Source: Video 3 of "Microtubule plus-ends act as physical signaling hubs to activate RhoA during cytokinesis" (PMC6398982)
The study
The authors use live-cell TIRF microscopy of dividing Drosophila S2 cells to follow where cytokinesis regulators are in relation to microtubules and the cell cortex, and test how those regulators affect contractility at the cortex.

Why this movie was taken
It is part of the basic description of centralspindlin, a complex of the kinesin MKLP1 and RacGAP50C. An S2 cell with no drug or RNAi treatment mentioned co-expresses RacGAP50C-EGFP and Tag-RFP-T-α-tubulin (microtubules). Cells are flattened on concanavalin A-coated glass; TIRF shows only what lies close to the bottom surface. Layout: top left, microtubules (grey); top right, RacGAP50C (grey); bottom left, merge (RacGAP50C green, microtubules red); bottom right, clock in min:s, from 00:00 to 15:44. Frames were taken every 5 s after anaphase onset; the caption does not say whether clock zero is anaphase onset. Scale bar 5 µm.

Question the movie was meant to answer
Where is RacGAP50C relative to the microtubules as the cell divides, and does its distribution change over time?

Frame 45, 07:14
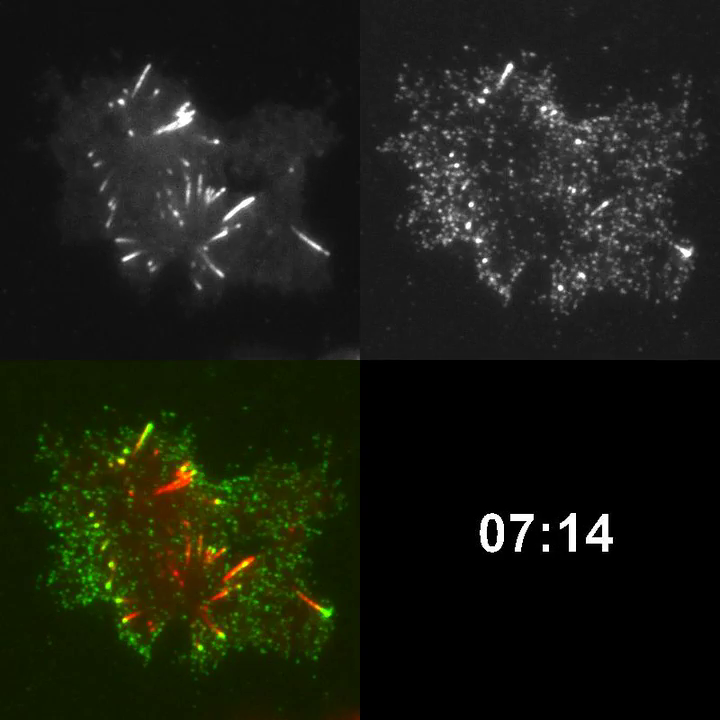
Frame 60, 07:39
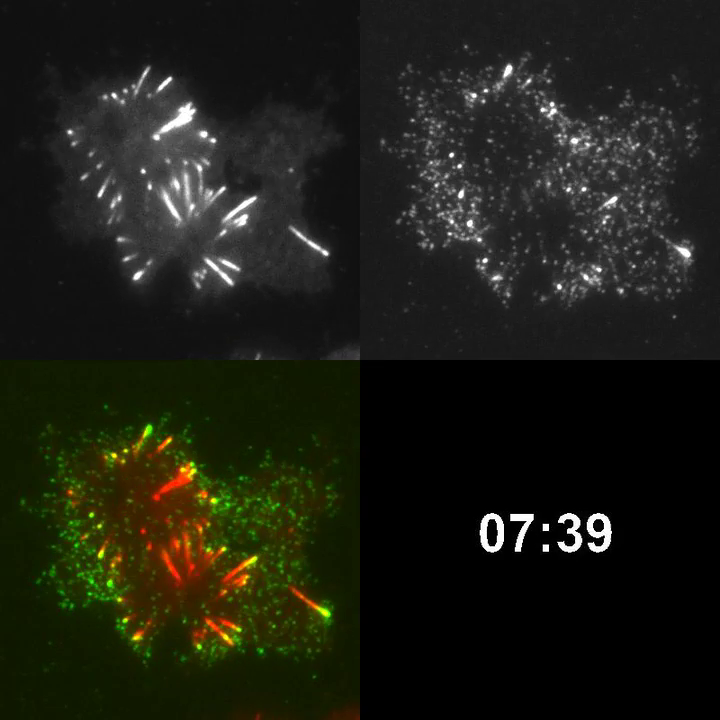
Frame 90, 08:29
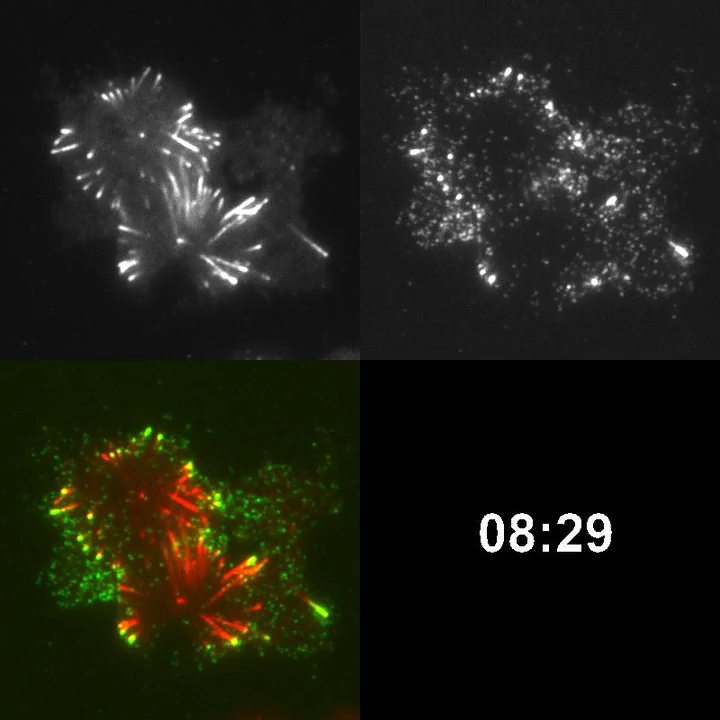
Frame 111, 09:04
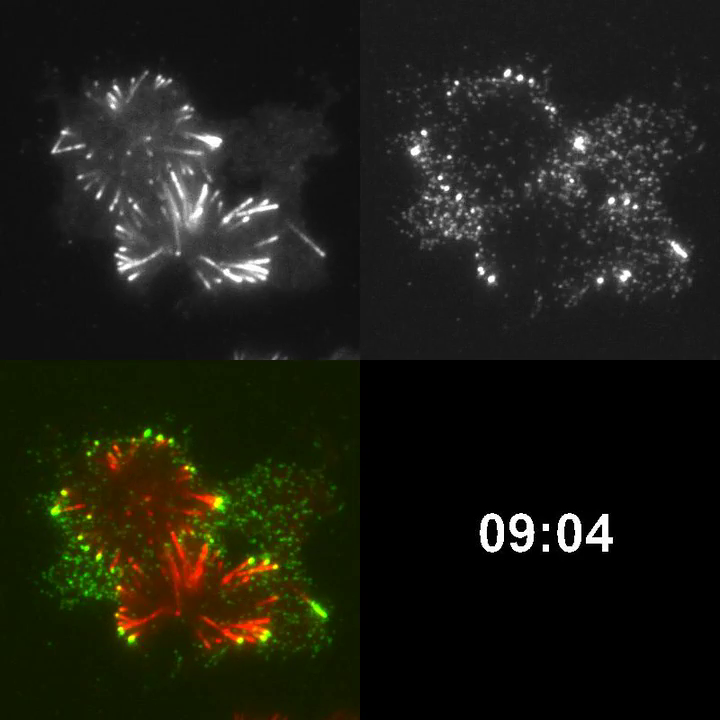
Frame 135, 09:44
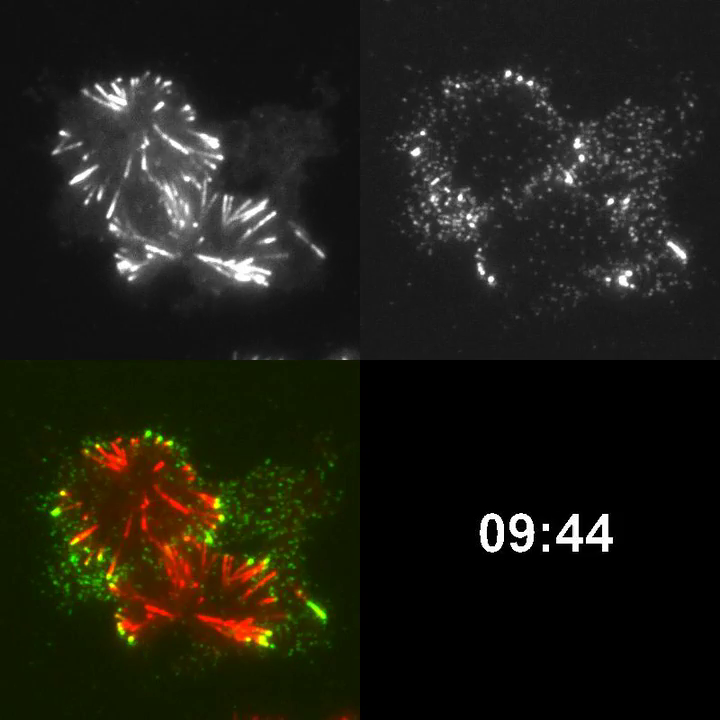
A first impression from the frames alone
Cortical RacGAP50C clears from the aster interior although few resolved microtubules touch the membrane there. Seen: at 07:39-08:14 the upper aster is mostly a rim of short segments around a sparsely populated interior, yet RacGAP50C is already depleted across that interior. At 11:34-12:24 the disc is again almost free of resolved shafts and is still depleted, while the distant lobe keeps dense puncta. This weakens the earlier idea that clearing depends on continued visible microtubule contact. Inference: a diffusible polar inhibitory signal, transport along shafts just above the TIRF field, or membrane flow could clear the disc. Established: polar clearing signals from centrosomes or anaphase chromosomes are known in other cells.

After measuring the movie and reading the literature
Division protein clears in discs beneath both asters
In one dividing fly cell, the cytokinesis protein RacGAP50C largely disappeared from two round patches of the bottom surface, one under each microtubule star, while staying on more distant surface; under the star examined closely, the loss did not depend on distance to the nearest visible microtubule, and its cause is untested.

What cannot be tested comes first. No movie opened depolymerises microtubules, inhibits Aurora A or labels the membrane, and 0 of 5 other movies shows the full pattern. The cause is therefore open, and the claim covers one cell.

What is seen: before anaphase, RacGAP50C dots cover the bottom membrane evenly. From about 6:30 they vanish from round areas under 2 of 2 asters and persist on the distant lobe and between the asters. The upper disc loses about 80% by 10 min while the lobe, in the same frames, loses about 5%; puncta fall from 10 to 3.4 per 1000 px. Bleaching does not explain this.

The reader stressed that few microtubules are seen there. At any instant this holds: 3-8% of the upper disc carries a resolved microtubule. Within 40 px of that aster's centre, signal does not rise with distance from the nearest resolved microtubule, and uncrossed pixels are as depleted as crossed ones. Lobe pixels equally far from microtubules keep 71-85%. I ran this on one aster only.

It does not show that microtubules are unnecessary. Most of the disc is crossed within about five minutes of counting. The tip ring moves outward and gathers RacGAP50C. Diffuse tubulin under the aster rises relative to the lobe, suggesting microtubules just out of reach, which is one of the reader's own refuting conditions.

Measurements against a plus-end account: isolated lobe microtubules clear nothing around them; the interior keeps losing signal after the ring has passed; less than half of the loss reappears elsewhere; no flow was found, although that test failed its own positive control. Measurements against a diffusible signal: RacGAP50C without its EB1-type motif loses little under asters (0.68-0.75, far cortex 0.82), and with EB1 depleted MKLP1 loss is not aster-centred, one cell each. Lifting is not excluded: upper-disc tubulin fell by a fifth or more and remaining dots dimmed, but lower-disc tubulin rose.

I put microtubule-borne removal at 42% and a graded signal at 38%, close to undecided.

The paper prints this cell in Fig 1B, dark discs visible but undescribed, and discusses gradients for loss of polar tips. Circular aster-centred clearing is known for cortexillin and myosin in Dictyostelium, and centrosome-driven loss for ECT-2 in C. elegans. What remains new is the protein and cell type; Vale 2009, unread, may cover even that.

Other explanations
(1) Graded signal from centrosome or chromosomes (Aurora A, PP1-Sds22, Ran), about 38%: favoured by dependence on aster distance, by equal loss in uncrossed pixels, and by loss continuing behind the tip ring; against, weak loss in delta-PTIV and no aster-centred pattern with EB1 depletion; inhibitor and chromosome tests unavailable. (2) Sequestration onto tips and midzone from a shared pool, about 8%: against, the lobe keeps its puncta. (3) Membrane lifting, about 7%. For: upper-disc diffuse tubulin fell from 52-55 to 38-44, and residual puncta dimmed 25-31% in the upper and 11-41% in the lower disc, against 2-15% in the lobe. Against: lobe tubulin fell more (39-41 to 21-25) without losing RacGAP, and lower-disc tubulin rose from 21 to 30. No membrane marker. (4) Cortical flow, about 3%: the correlation test was uninformative because its microtubule control also peaked at zero shift. (5) Bleaching, scaling or repeated frames, under 2%: within-frame lobe control.

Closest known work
Nearest opened, by geometry: PMC9016623 (Dictyostelium, cells between planar surfaces): circular zones low in cortexillin and myosin II around each aster in anaphase. Nearest opened, by pathway: PMC9799973 (C. elegans): cortical ECT-2 displaced near centrosomes through Aurora A and cortical flow, wider when microtubules are depolymerised, and not abolished by loss of CYK-4. PMC7401816 (opened, C. elegans): dynein removes polar myosin II. PMC6398982 (source, opened): loss of polar tip signal. Left as new: the cleared protein is centrally RacGAP50C, in S2 cells, with distance measurements in one aster. PMC8490981 and PMC8065111: search abstracts only. Mangal 2018, Rodrigues 2015, Vale 2009: cited by the source, not opened; Vale 2009 (kinesin-6 at the S2 cortex) may already describe this.

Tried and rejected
Bleaching (rejected by lobe). Clearing only where resolved microtubules had passed (not supported at three thresholds, upper aster). Membrane lifting (disfavoured, not excluded; my earlier statement that disc tubulin did not drop was wrong for the upper disc: it fell about 20-25%). Outward flow by correlation (failed positive control). Signal conservation (partial). Mutant and EB1 movies as clean tests (one cell each, differing markers, expression and duration). Not run, because impossible here or calls exhausted: depolymerisation, Aurora A inhibition, membrane marker, deeper imaging, nearest-microtubule test on the lower aster.

